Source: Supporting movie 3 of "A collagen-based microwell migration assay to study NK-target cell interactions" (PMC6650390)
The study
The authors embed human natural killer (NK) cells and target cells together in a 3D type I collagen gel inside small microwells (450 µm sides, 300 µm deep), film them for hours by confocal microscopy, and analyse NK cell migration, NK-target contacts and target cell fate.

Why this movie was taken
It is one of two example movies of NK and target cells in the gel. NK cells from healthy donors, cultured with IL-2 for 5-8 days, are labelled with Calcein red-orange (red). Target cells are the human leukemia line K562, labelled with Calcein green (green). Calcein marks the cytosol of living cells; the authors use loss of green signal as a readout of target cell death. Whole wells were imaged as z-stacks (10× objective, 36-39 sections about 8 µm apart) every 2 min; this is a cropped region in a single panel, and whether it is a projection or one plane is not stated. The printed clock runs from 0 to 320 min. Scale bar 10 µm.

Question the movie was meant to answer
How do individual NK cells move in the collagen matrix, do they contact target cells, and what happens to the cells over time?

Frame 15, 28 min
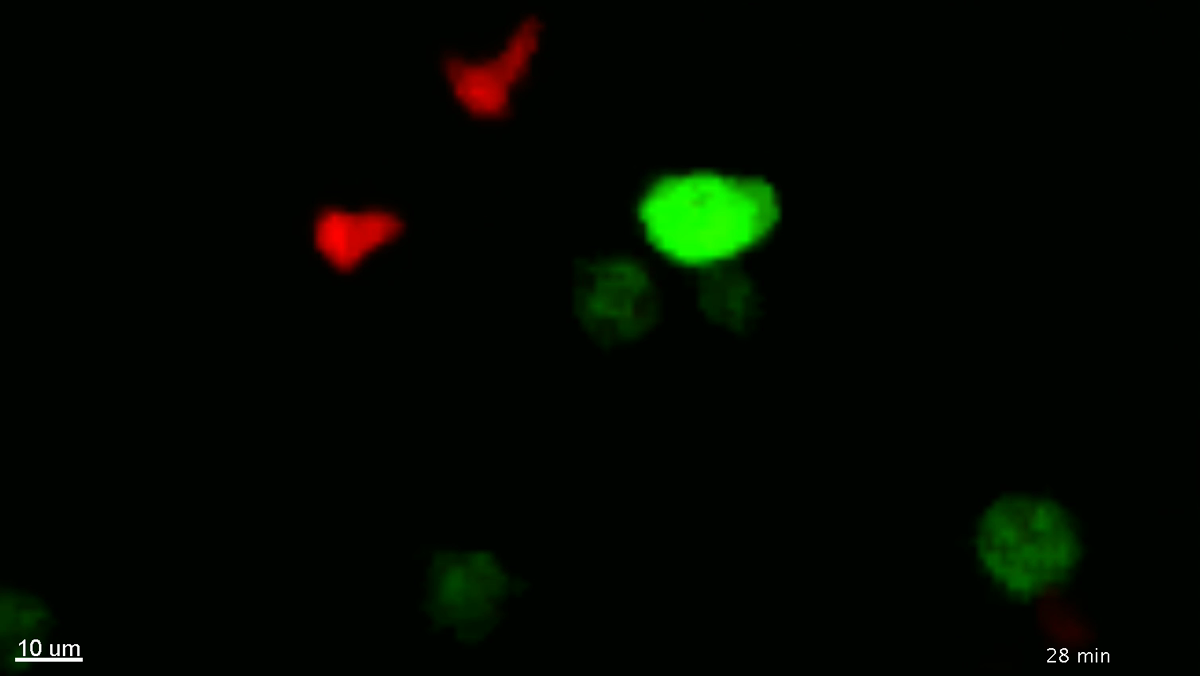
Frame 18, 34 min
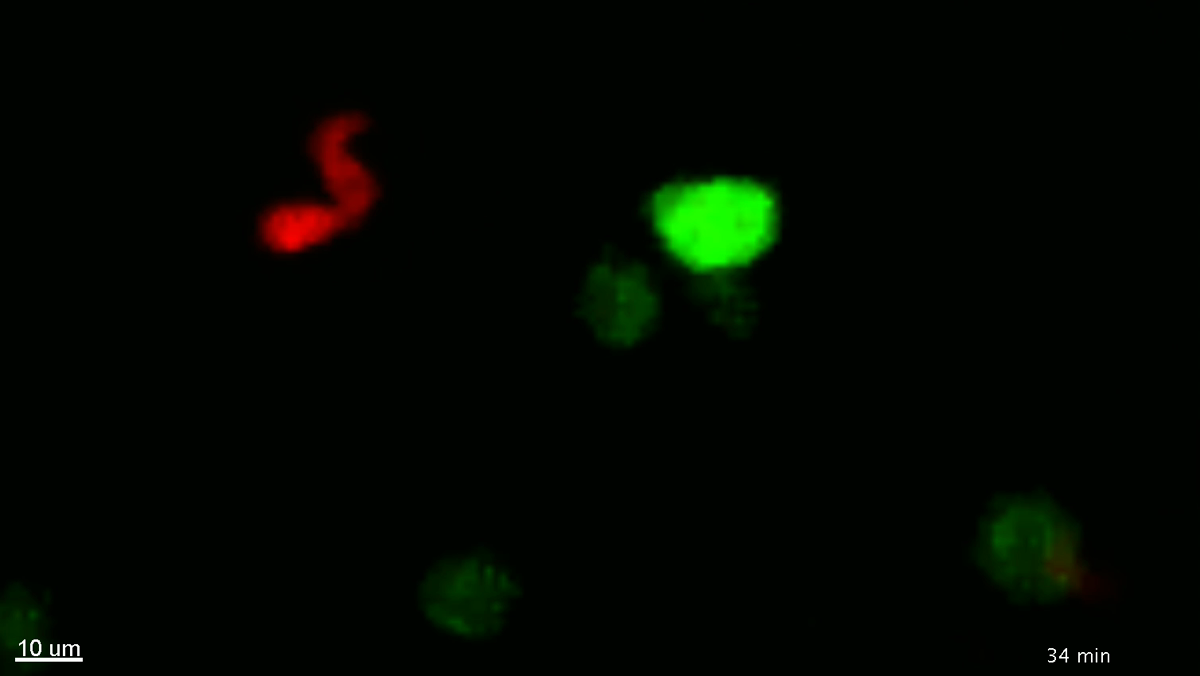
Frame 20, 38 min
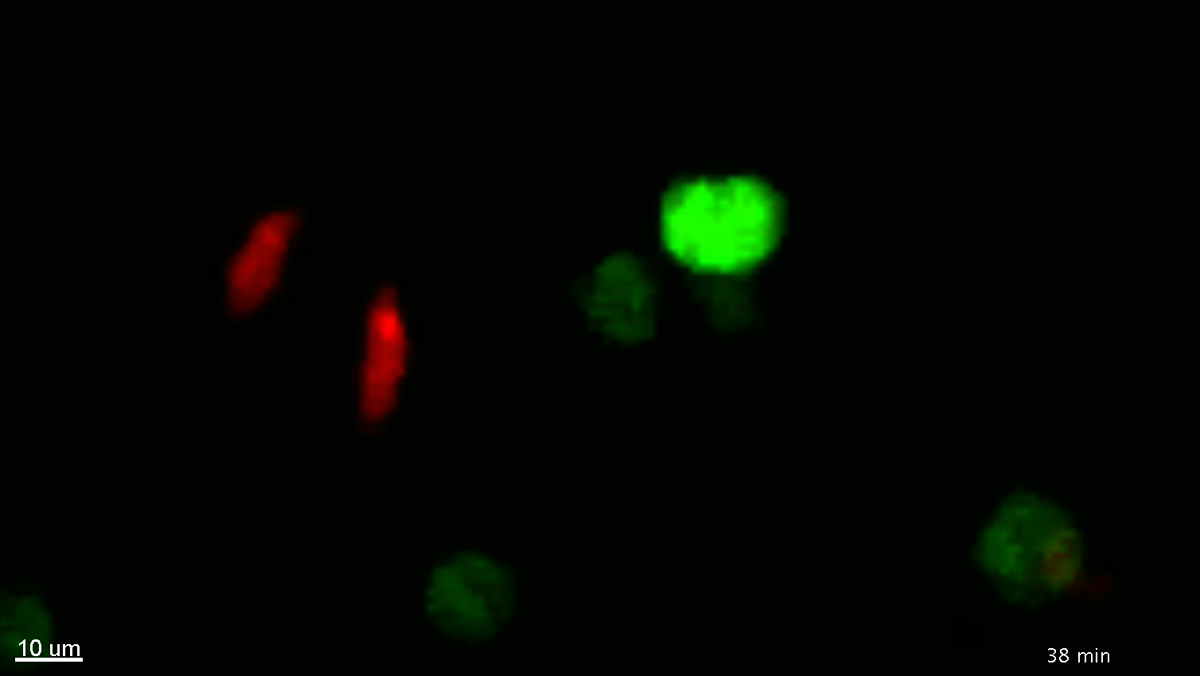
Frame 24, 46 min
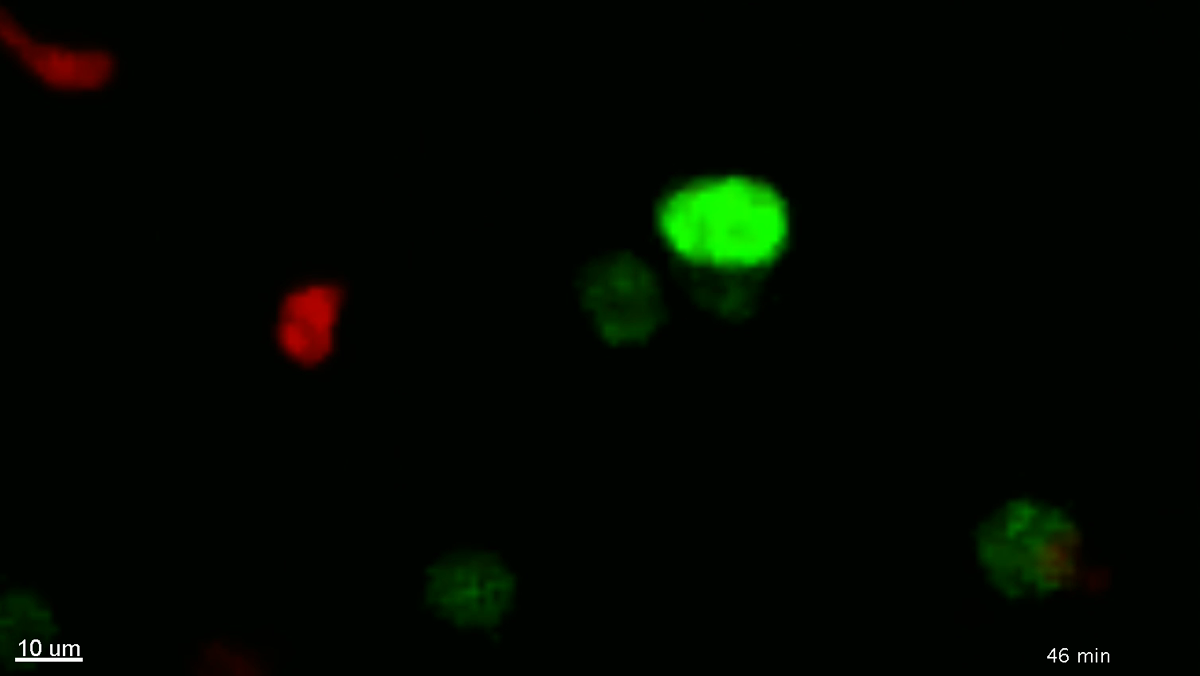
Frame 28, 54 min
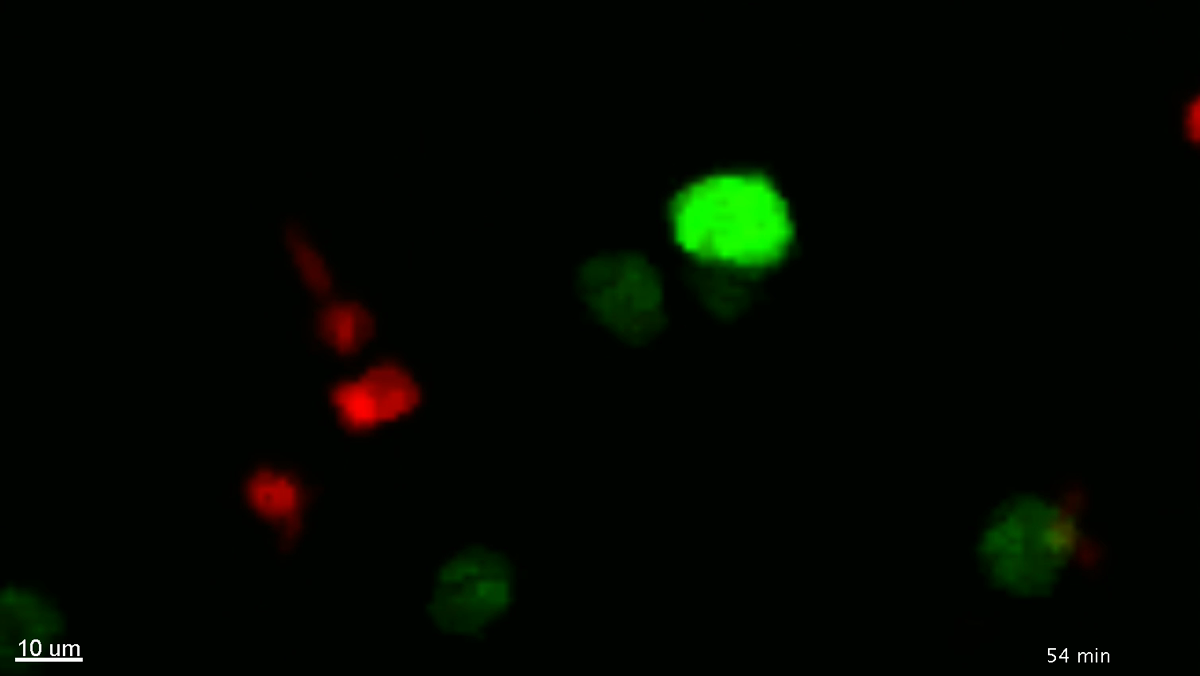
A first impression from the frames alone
One target loses calcein in three separated steps during one continuous NK engagement. Seen: calcein drops by about a third at 28-30 min as overlap begins, holds for about an hour, falls by almost half at 90-92 min, then loses most of the rest at 104-108 min while the cell tapers, shrinks and turns patchy. Dim neighbours do not step with it. Known: perforin pores can be resealed by membrane repair, and NK hits can be sublethal and additive. Inference: the plateaus may be successful repairs between granule deliveries from one NK cell, with a later hit exceeding repair. Alternatives are one early leak followed by a late death-receptor death, or depth shifts for the smaller steps. The background treats calcein loss as a single readout of death and does not describe graded loss.

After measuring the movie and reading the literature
One leukemia cell loses its dye in stages
In one recorded cell (1 of 3 targets seen to die), a leukemia cell held by a natural killer cell lost its viability dye in stages over about 80 minutes, while the other two lost most or all of theirs within 2 minutes; the cause of the staging was not tested.

What cannot be tested comes first: the movie carries no readout of pores, calcium, granules, granzymes or caspases, and no z-summed dye, so repair between hits is a guess. What can be seen is one event: 1 of 3 targets lost beside an NK cell goes dark in stages. The other two do so in one interval.

With the printed clock excluded, the K562 cell at the right averages 506, then 455 after a small drop at 16 min. It falls to 339 at 30 min, sags to 288 by 82 min, dips to 238, drops to 125 at 92 min, and is nearly gone by 110 min. Change-point fits choose 30 and 92 min and beat smooth curves. The first fall leaves the outline unchanged and affects the half away from the NK cell equally, so the NK cell is not simply masking it. The second comes with a smaller outline, the last with ragged collapse. The NK cell brushes the target at 18-20 min, steps off, returns at 28 min, and overlaps it in projection from 30 min.

The two main falls are not equally secure. At 30 min the bright target, unsaturated in Movie 2, also dims by 11-13% and partly recovers; normalised to it, the first step is only 17%. Equal-sized drops appear in 2 of 23 windows of an untouched dim cell. The 92-min fall has no such problem: controls stay at 0.92-1.01, and the normalised ratio is 0.55. In between, mean intensity is flat (+2±5 % per hour), so the pause itself is real in the displayed signal. Extra small drops at 16 and 82-84 min mean "three clean steps" is too tidy.

The source paper treats calcein loss as death, and the text, Figure 5 and supplement legends show no intensity trace. The nearest paper opened, PMC2980494, described IL-2-activated NK cells killing calcein-labelled targets either abruptly or through a partial drop followed by slower leakage; its example lost 40% at docking, 20% more by 37.5 min, with 20% left at 69 min. Repeated perforin events within one contact, with recovery, are published for T cells.

What remains new is the flat pause in a single cell. It fits resealing before a later hit. It fits equally well one early leak followed by delayed apoptosis, or a first step that is largely a field-wide dip before a single late death. I rate it a further instance, n = 1 and in a 3D gel, of a known slow killing pattern, with the mechanism untested.

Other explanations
1. Repeated granule deliveries with repair between them, the first reader's reading (about 15%, one possible mechanism of the best explanation). For: the flat pause fits resealing; repeated calcium events from one T cell in one contact, and recovery, are published. Against: no readout of hits here; published within-contact intervals have medians of 4 and 18 min, not about 60; step 1, the supposed first hit, is weak once controls are considered.
2. Early sublethal leak, then late granzyme or death-receptor apoptosis, step 2 being the start of shrinkage (another mechanism of the best explanation, not separable). For: area falls at step 2 (0.78) and onward. No test here.
3. Step 1 is mostly a field-wide dip or measurement noise, and the target really dies in one delayed process from 82-92 min (about 20%). For: Movie 2 dip at the same frame; equal-sized drops in 2 of 23 windows of an untouched dim cell. Against: the target does not recover, other main-movie controls are 0.89-1.05, and there is no correlation of frame-to-frame changes between cells (|r| up to 0.3).
4. Depth or display effects making up the later loss (under 5%). Against: controls 0.92-1.01 at frame 47; ragged collapse.
5. Bleaching as full explanation (under 5%): cannot make one-frame drops. Dim controls do fade fast (left cell -62±12 %/h integral), so slow fading in this movie is common and not itself a sign of attack.

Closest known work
Nearest: PMC2980494 (opened; 2010, same senior group as recalled, not checked). Same calcein dyes, IL-2-activated human NK cells, 1.5 min frames. Slow killing (partial drop under 75%, then slower leakage) versus fast killing (over 75% at once, about 30% of 117 kills); two mechanisms proposed. Different: 293T targets in microwells without collagen, and slow leakage rather than a flat pause and a second abrupt drop. Left as new here: only that pause, in 1 K562 cell in a 3D gel.
PMC8410835 (opened): T cells deliver repeated perforin events within one contact, with recovery and additive death. Different cell type and reporters.
PMC3464457 (opened): slope of the calcein curve indicates rate of death.
PMC4820656 (opened): calcein screening of single NK cells; passages read contain no graded-loss result.
PMC7568558 (opened): NK killing in 3D collagen; passage read contains no staged-leak result.
PMC6092488 (search result only): granzyme and caspase reporters in single NK targets.

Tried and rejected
- First measurement box included the printed clock, adding a floor of about 60-75 thousand; redone.
- Far-left control overlapped the scale bar; only a thin slice remained after masking, so it is weak.
- Bright target is saturated in the main movie (58% of its pixels at or above 240 at frame 1); Movie 2 used instead.
- Masking by the NK cell rejected: the opposite half falls equally.
- My earlier statement that the target fades no faster than untouched cells was tested and holds for integral and mean.
- My earlier claim that step 1 stands well clear of noise was narrowed after counting control windows.
- Locating the staged target in Movie 2 failed.
- One script ran out of memory and was repeated.

